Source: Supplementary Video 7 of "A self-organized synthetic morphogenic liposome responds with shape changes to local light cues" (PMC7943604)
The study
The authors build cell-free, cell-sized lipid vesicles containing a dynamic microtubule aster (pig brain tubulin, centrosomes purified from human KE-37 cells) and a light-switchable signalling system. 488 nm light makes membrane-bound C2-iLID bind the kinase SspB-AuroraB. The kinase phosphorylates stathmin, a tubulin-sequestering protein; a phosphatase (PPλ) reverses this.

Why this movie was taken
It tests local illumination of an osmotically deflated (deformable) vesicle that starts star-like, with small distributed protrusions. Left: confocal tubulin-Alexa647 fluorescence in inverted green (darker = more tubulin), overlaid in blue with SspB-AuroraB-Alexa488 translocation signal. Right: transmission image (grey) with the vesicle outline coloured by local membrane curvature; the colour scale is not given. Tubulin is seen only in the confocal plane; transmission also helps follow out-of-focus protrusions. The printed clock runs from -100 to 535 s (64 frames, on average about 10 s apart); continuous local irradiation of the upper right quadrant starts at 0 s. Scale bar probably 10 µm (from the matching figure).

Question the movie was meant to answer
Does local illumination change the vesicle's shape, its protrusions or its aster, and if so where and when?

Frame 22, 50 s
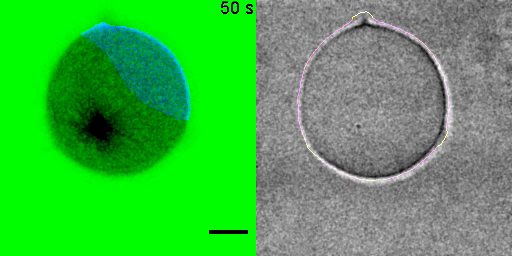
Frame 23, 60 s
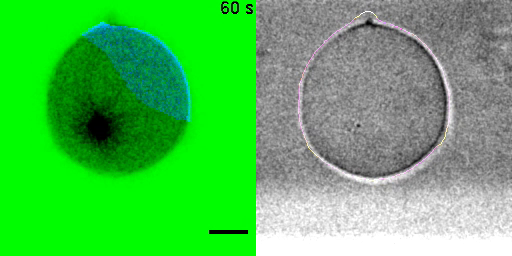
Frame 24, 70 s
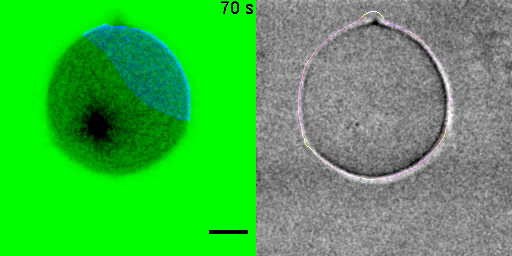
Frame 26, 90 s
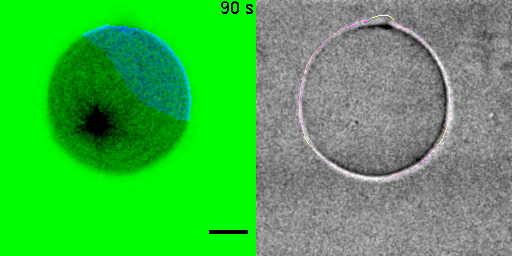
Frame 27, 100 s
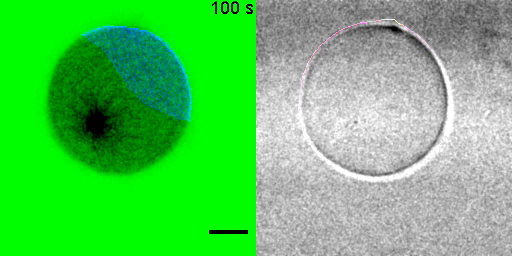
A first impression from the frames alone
A dense wall thickening outlives its protrusion and appears to seed it again. Seen: from about 36 s a dark thickening in transmission sits under the sliding protrusion and moves with it. When the protrusion flattens (about 120-200 s) the thickening remains, moves only a little further and then stalls. The pointed, tubulin- and AuroraB-rich protrusion rebuilds at this spot from about 210-220 s. Confocal shows little tubulin concentrated there during the flat phase. Inference: the vesicle may keep a local memory of a protrusion, such as a microtubule bundle lying flat, folded membrane, or a cortical nucleating body (several centrosomes can be encapsulated). Light would then revive an existing site rather than choose a new one. Alternative: the protrusion stayed whole above or below the plane and only its projected height changed.

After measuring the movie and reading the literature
Protrusion swings out of focus, then returns
In one artificial cell, a microtubule-filled bump seems to flatten and regrow at the same spot, but measurements fit a bump that swings out of the imaging plane and back, much as the authors told their referees, although some real shortening is not excluded.

What cannot be shown comes first. This is one event in one vesicle, and no z-stack was taken while the protrusion looked flat: Fig. 9a has projections only before and after. So persistence is inferred, not seen.

The first reader saw a dark thickening in transmission that outlasts a sliding protrusion, and proposed a local memory from which light revives it. The thickening is real. It slides smoothly from 101 deg at 36 s to 58 deg at 150 s, stalls, and the pointed outline returns at 61-64 deg from about 210 s.

The memory is not needed. As the outline flattens, the spot moves inward by about 4-5 pixels, then back out as the outline returns, while its integrated darkness hardly changes (521-646). Two control angles show no inward shift. A bump on a sphere that swings off the equator and returns would look like this. A faint tubulin haze outside the rim persists in the phase average, 12 against 5 at neighbouring angles, though in 2 of 9 frames it is no stronger than the largest noise window or barely so.

An accidental focus step at 340 s gives a further test. The rim contrast inverts; this protrusion's haze doubles (56 to 113) while the other protrusion's falls from 26 to 6, and the lumen hardly changes. Only a moved plane does that. The dark spot largely vanishes (409 to 66). So its darkness depends on focus, and this protrusion had been partly off-plane around that time.

One measurement goes against a pure swing. Height fell from 11 to 2 pixels, whereas 20-23 degrees of tilt predicts 4.4-6.2. Some shortening probably accompanied it; complete collapse and regrowth keeps about 8%.

The source paper already holds the explanation. Its text says out-of-focus protrusions were followed in transmission in this video. Asked why AuroraB was missing at 40-100 s, the authors replied that a protrusion was moving out of focus; carrying this on to 120-200 s is my step. Fig. 9d shows the gap without comment, and Supplementary Fig. 8a shows other protrusions crossing the vesicle face. Of three other movies opened, only Supplementary Video 8 has transmission; no dark body stayed at the one site where a thin protrusion vanished. PMC12078856, opened in passages, reports microtubule spikes in vesicles but nothing about re-used sites.

Verdict: observation confirmed, interpretation not supported; ordinary projection, probably with some shortening. What moved the protrusion is untested.

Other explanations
1. True flattening with a lasting remnant (flat bundle, folded membrane) that reseeds, about 8%. For: height falls to 2.0 px where tilt predicts 4.4-6.2; haze exceeds its null only weakly in 2 of 9 frames; same angle on return. Against: radial excursion with conserved darkness, haze in the phase average, focus dependence.
2. Shortening plus tilt of one persistent protrusion: counted within the best explanation; fits the height shortfall best.
3. Different protrusions meeting at one angle, about 4%. For: curvature kymograph has a gap. Against: dark track is continuous.
4. Cortical second centrosome or nucleating body, about 2%. For: more than one centrosome can be encapsulated (stated in the finding, not tested). Against: no compact tubulin focus at the spot in-plane; an off-plane one would be missed.
5. Splice, gain or rim-fit artefact, about 1%. Frame differences are steady apart from frames with transmission bands and the 50-51 focus step; control angles show no inward shift.

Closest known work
PMC7943604 (source, opened in passages with figures and supplements): same vesicle and same out-of-focus explanation; differs in not naming the thickening or the gap. PMC12078856 (opened, passages): microtubule spikes and membrane deformation in giant hybrid vesicles; the passages read have nothing on a protrusion re-using a site. PMC7680900 (not opened, abstract opening only): fascin-actin bundles deforming vesicles, a different filament. Left as new: only the measurement that this one protrusion's dark spot moves inward and outward with focus; no new biology. Three searches, not exhaustive.

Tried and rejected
Coloured-outline height kymograph: too gappy. Bright-edge tip height: undefined in 7 of 31 frames, so used only as medians and rank order. Tubulin just inside the rim: site excess 10-13 in the flat phase but 3-15 in other phases, not discriminating. AuroraB radial peak: dominated by rim misfit. A script crashed for late frames and was rerun. First haze null was contaminated by a patch near 195-205 deg; replaced by a window list. Haze versus dark area (Spearman -0.94) is not decisive, since both models predict it.

